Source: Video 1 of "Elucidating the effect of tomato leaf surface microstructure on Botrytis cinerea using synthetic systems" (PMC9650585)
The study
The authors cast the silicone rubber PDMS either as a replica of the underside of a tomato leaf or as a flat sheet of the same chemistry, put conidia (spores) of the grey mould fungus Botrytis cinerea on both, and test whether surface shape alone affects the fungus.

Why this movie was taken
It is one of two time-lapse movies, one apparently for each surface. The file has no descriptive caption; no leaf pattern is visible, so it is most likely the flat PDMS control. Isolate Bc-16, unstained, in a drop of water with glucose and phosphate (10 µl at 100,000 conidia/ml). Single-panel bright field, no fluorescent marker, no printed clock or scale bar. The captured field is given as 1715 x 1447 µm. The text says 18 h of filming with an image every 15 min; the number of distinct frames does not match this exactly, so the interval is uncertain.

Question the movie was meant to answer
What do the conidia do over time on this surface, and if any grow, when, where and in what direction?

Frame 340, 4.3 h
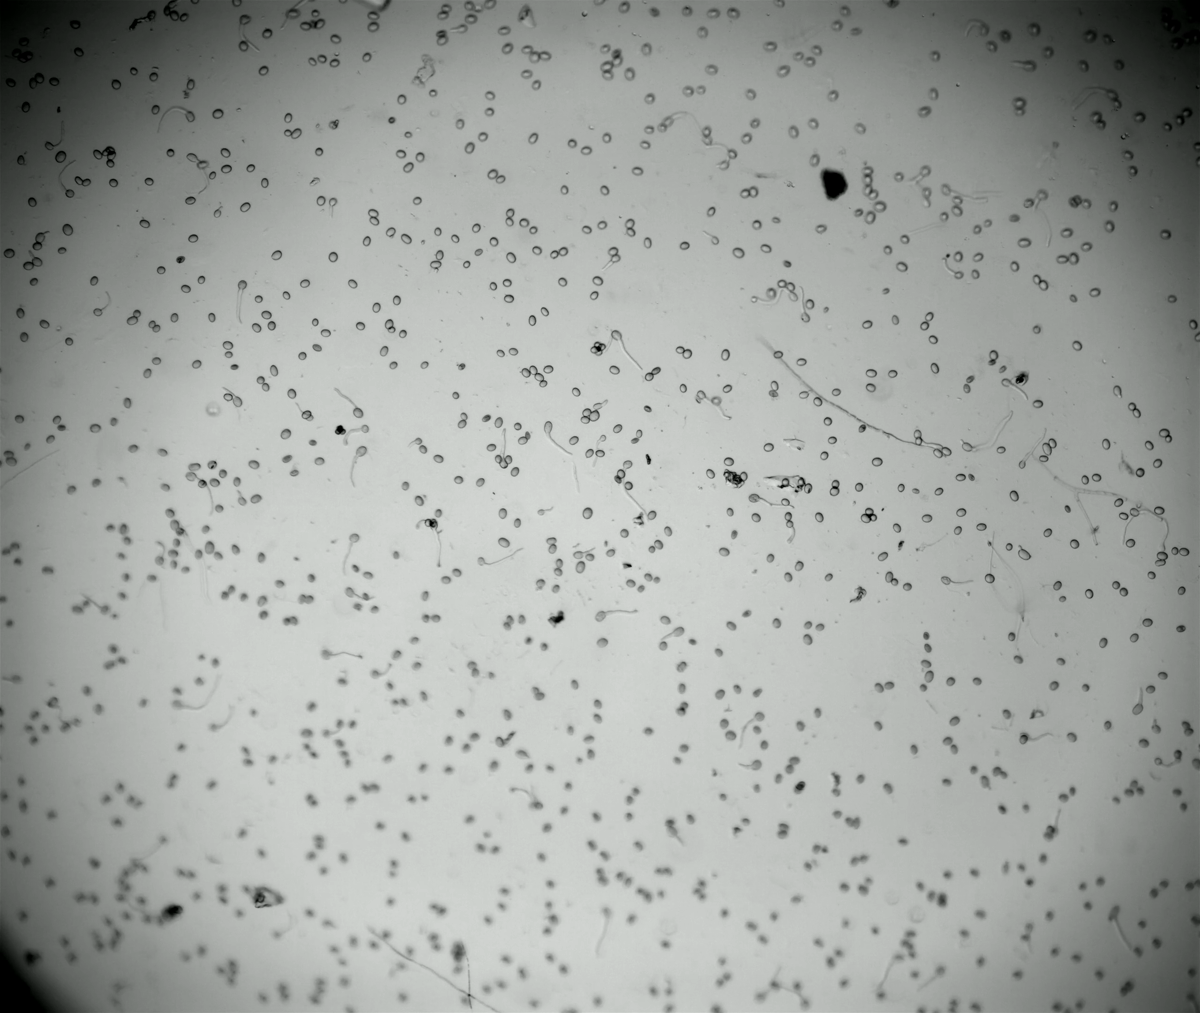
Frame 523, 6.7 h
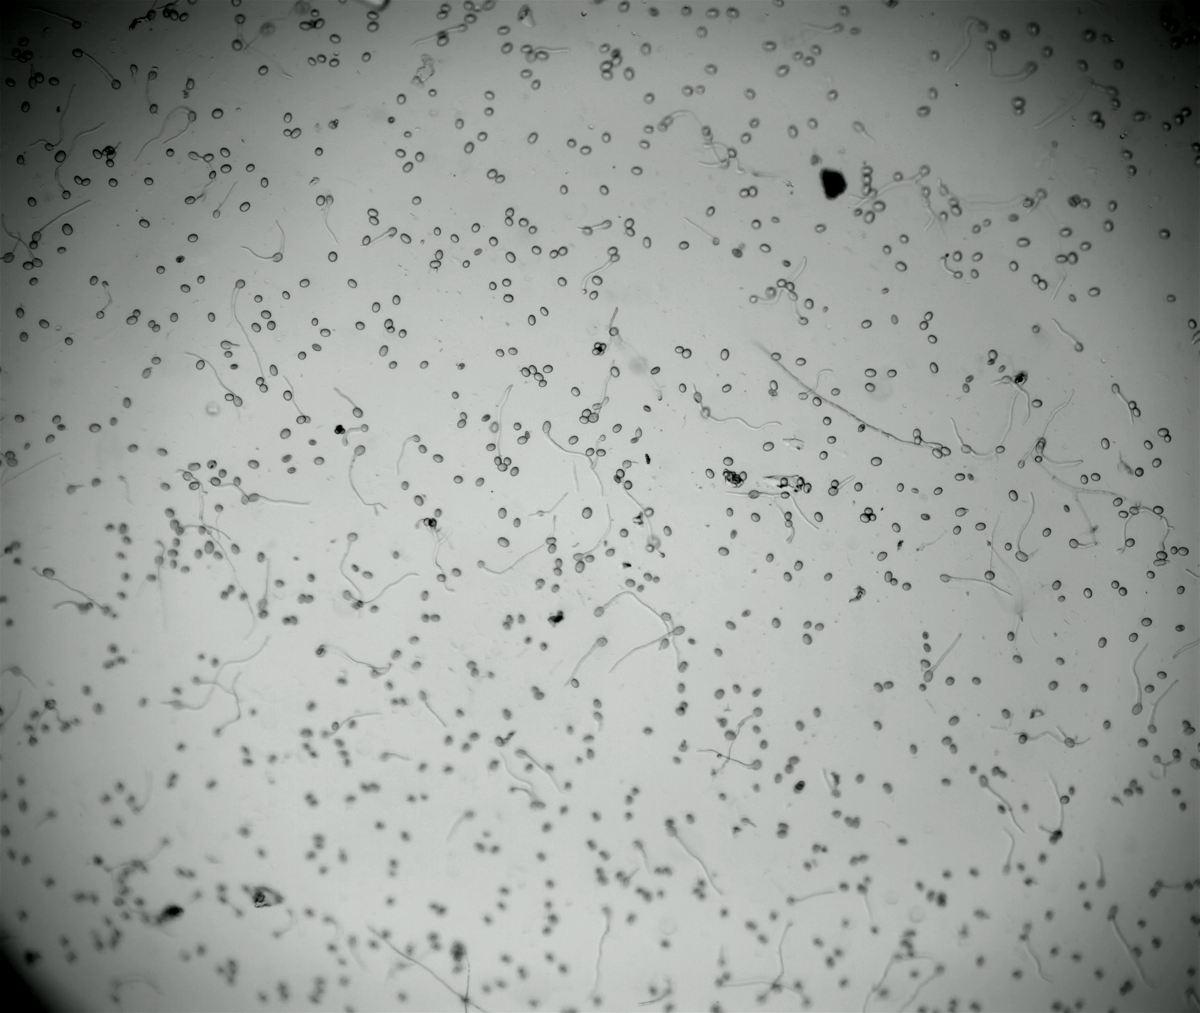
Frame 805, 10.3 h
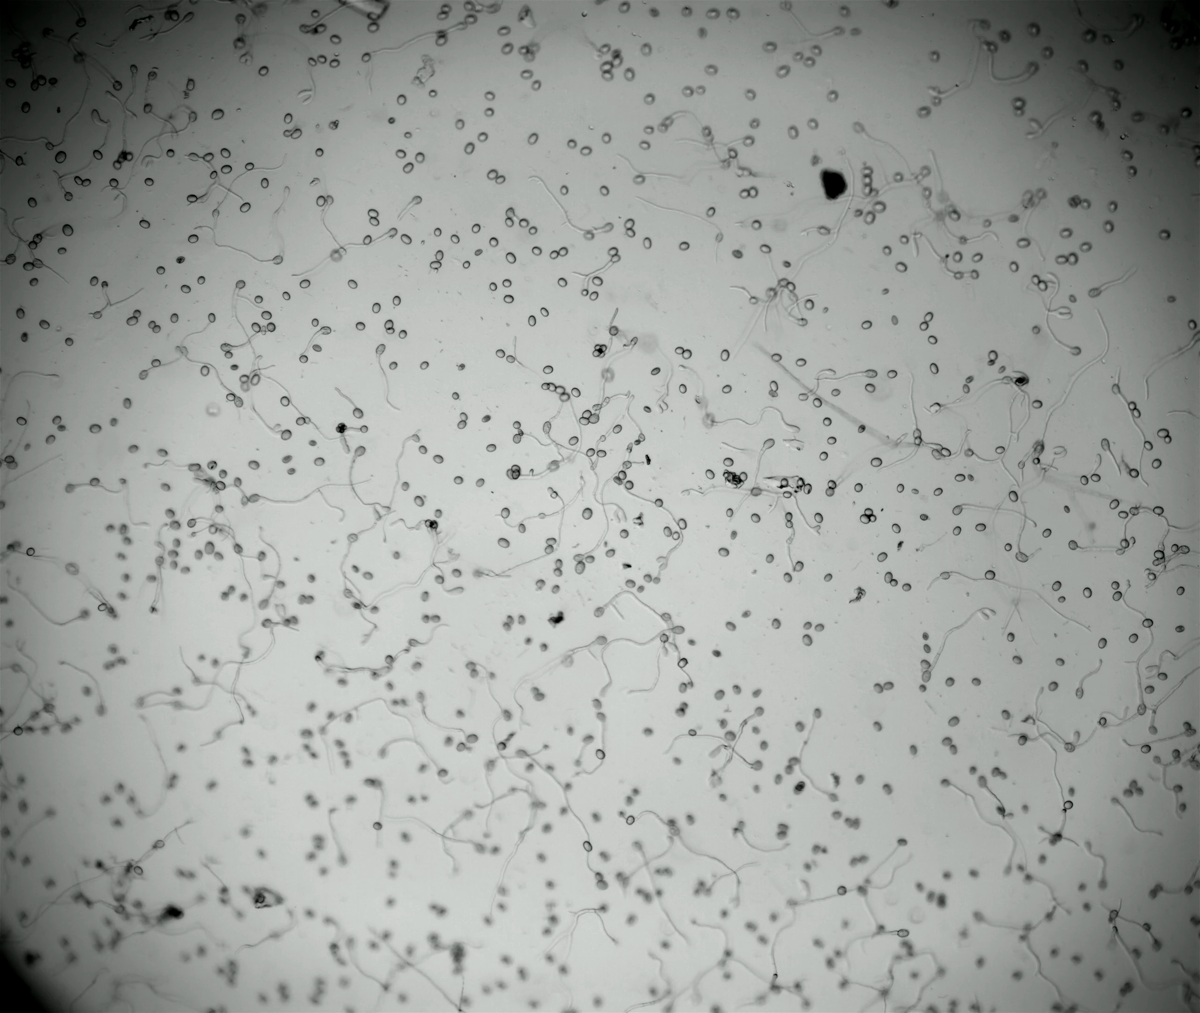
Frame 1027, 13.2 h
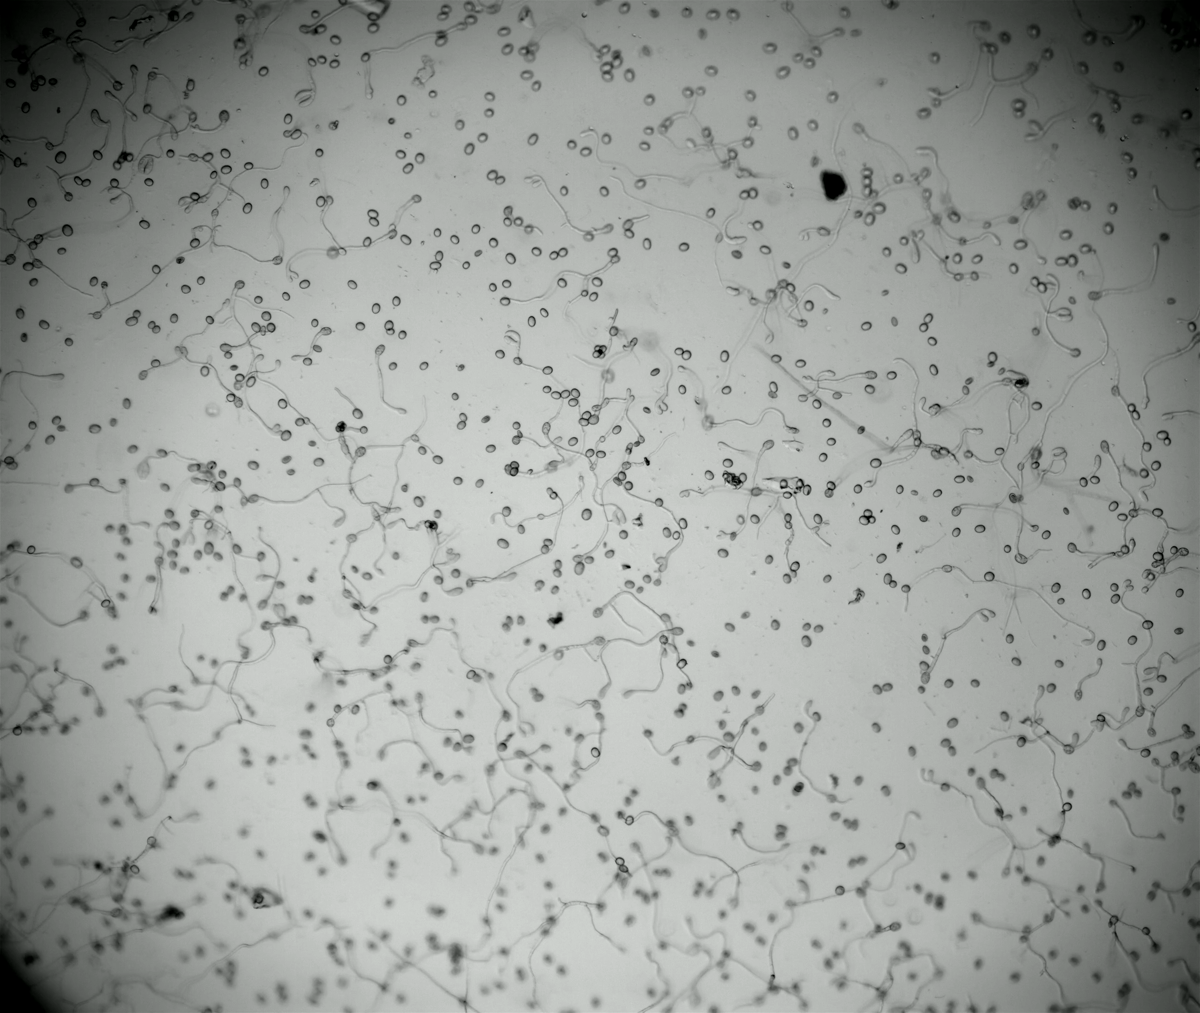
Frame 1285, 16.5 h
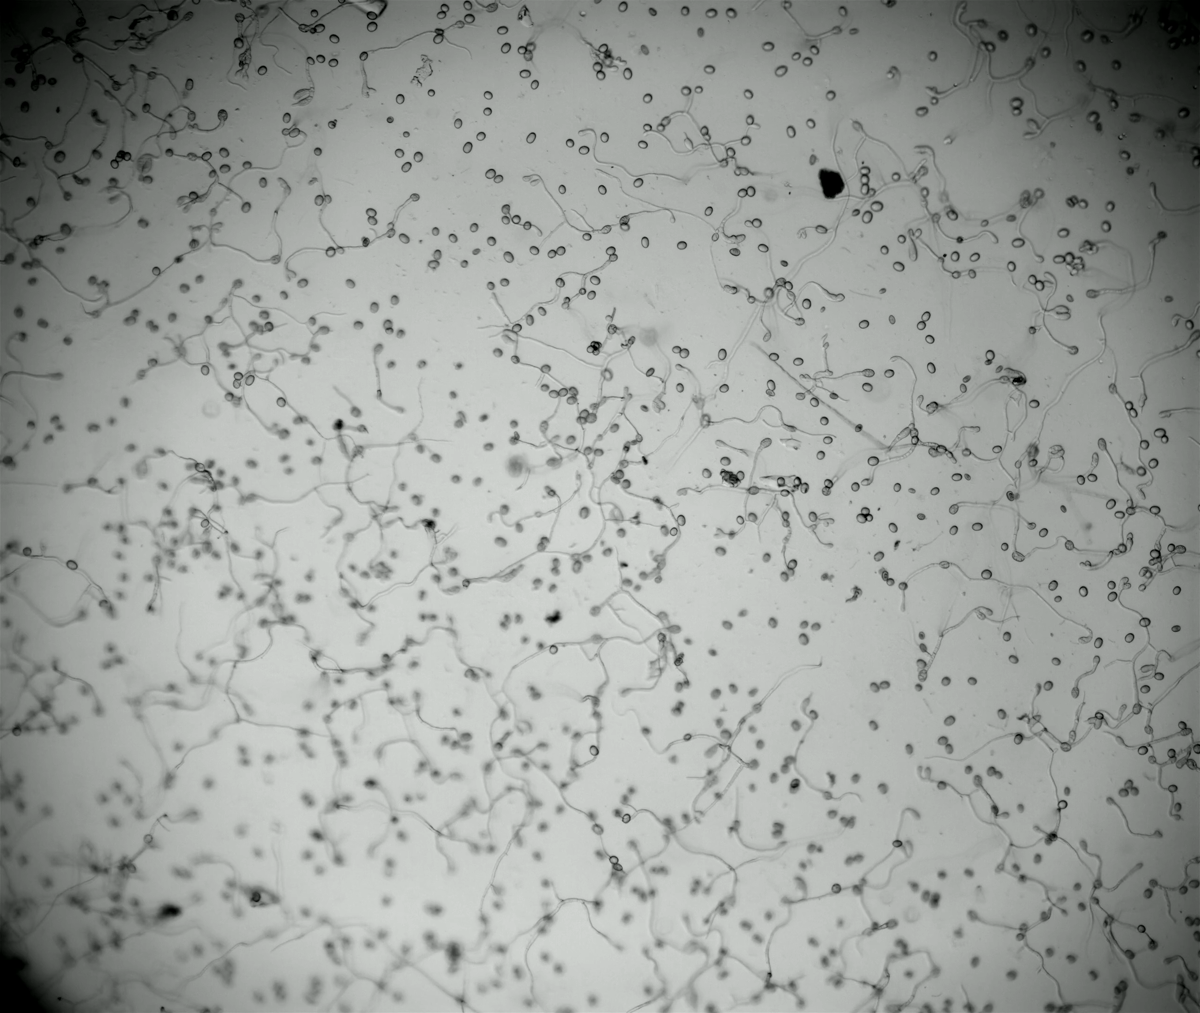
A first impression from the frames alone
Two spore groups contract into tight clumps at about the same time; one then opens into a row. Seen: until about 8.2 h both groups are loose sets of separate ovals. By about 8.7 h the upper group looks like one dense clump and the lower group has drawn into a tight set of about four spores. By about 9.8 h the upper group lies as a short row, while the lower one stays clumped. A strongly defocused disc, probably a raised spore or tip, moves between the groups from about 7.2 to 9.3 h. The notes report gathering into one clump, but not the near-synchrony or the re-opening. Inference: one partly raised hypha may be stuck to both groups, storing bending force as it grows and then slipping. Growth force, hyphal stickiness and weak spore-PDMS adhesion would then redistribute spores in jumps.

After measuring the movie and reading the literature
Growing fungal thread flips one row of spores
In one event, a growing grey-mould thread lifted a neighbouring row of four ungerminated spores on end and laid it down reversed within about two hours, so what looked like clumping and re-opening was one turning movement seen from above.

Most Botrytis conidia on this flat silicone do not germinate. This single event shows that a neighbour's germ tube can pick some of them up. First, what is missing: there is no z-stack, no stain, no blind tracking and one full example.

A germ tube from the lower group grows upward from about 3.5 h. By 6.2-6.7 h a spore beside it is losing focus. At about 7.5 h its tip touches S1, the end spore of a chain of four ungerminated conidia. Only then does the chain move. S1 shifts at 8.0 h and blurs at 8.2 h; by 8.7 h all four overlap, the reader's 'clump'. By 9.5 h they lie sharp in a row again, reversed, with the smallest spore, S4, almost in place.

The S4-S1 vector along its original axis runs from +20.8 px through zero to -21.9 px, and end-to-end length recovers (20.8 against 22.4 px). That fits a chain turned up and over better than contraction and re-opening. It is not a rigid page: spores lift one after another, and the final direction is 15-20 degrees off a mirror image. Meanwhile the carried spore swings about the lower group from 105 to 6 degrees, and the lower group goes from 16.3 to 7.6 µm mean spacing. S1 and the carried spore step together (r = 0.93, 11 dependent steps). Drift is under 1 px and near neighbours hold position at the time. A cruder site-change measure is less tidy: the lower group registers weakly and three of five controls rise, as moving objects pass two of them.

So the observation stands: both groups tighten together, and one of two re-opens. The interpretation stands in part. One thread linking them is seen. Glue rather than hook, and growth-driven buckling, are untested. Sudden slipping is not shown, since the swing is spread over seven intervals.

Elsewhere, one three-spore group clumps after a thread passes and partly re-opens, and threads lift or carry spores at three more of eight chosen sites. On the leaf replica, 0 of 9 chosen sites flipped and 2 of 9 gathered.

The paper does not describe lifting, though Figure 4A prints this field before, during and after. The nearest paper opened, HyphaTracker, treats displaced and out-of-focus growth as errors; hyphae bending off obstacles are known. What is left as new is one reversed chain: a new case of a known kind. Inference: in fields like this, late spore positions need not be landing positions.

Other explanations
1. In-plane contraction and re-opening. For: stills look so; the chain is not a perfect mirror and lifts spore by spore. Against: zero projected length with S1 out of focus, then reversed order at the same length. About 8% for the upper group. The lower group is lastingly compact; stacking versus gathering there is not resolved.
2. Fluid flow, drying or stage drift. Against: near neighbours do not shift at the time, drift under 1 px. For: some control sites show raised change, explained by eye by passing objects. About 2%.
3. Focus or overlap only. For: the upper clump is projection overlap. Against: spores end elsewhere, sharp, reversed. About 2%.
4. Second germ tube, from the spore at (547,427), drives the chain. For: its tip lies beside S1 at 9.3-9.5 h. Against: it is about 20 px away when the chain turns at 8.5-8.7 h. It may help stop the chain. About 6%.
5. Hooking or pushing without glue. For: the tip passes under or beside S1 at 7.7-8.0 h. Against: S1 and the disc stay with the thread; the disc travels about 70 px. About 35%; not separable here.
6. Sudden release of stored bending. Not required; about 20%.

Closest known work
Nearest opened: PMC5766585 (HyphaTracker, Fusarium; passages). Same: displaced conidia and hyphae growing out of focus into the liquid. Differs: excluded by hand as nuisances; no carrying of ungerminated spores by a neighbour's thread.
PMC10964749 (AMF-SporeChip; passages). Same: a hypha that keeps growing against an obstacle bends and pushes itself away. Differs: fixed obstacle, nothing carried.
PMC9000080 (same group, Botrytis on PDMS; passages). Same: weak immediate adhesion of ungerminated conidia, stronger delayed adhesion. Differs: washing assay.
PMC7643834 (Candida hyphae on silicone, AFM; passages): adhesion and detachment only.
Not opened, abstracts only: PMC9973262 (spore aggregation), PMC2647545 (biofilm detachment from silicone), PMC11178357 (cyanobacterial buckling).
Left as new: one tracked case of a thread re-laying a chain of ungerminated neighbours in reversed order.

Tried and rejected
Site-change statistics were too sensitive to illumination, focus and passing objects: they register the upper group clearly, the lower group weakly and three of five controls late, so hand tracks carry the argument. The automated strong-change list mixed lifts with passing hyphae and debris, so no field-wide rate is claimed. The Video 2 automated scan returned nothing and was replaced by nine chosen sites. Thread length was not used to prove buckling, because height is unknown. Synchrony against random moving groups and blind re-tracking were not run.

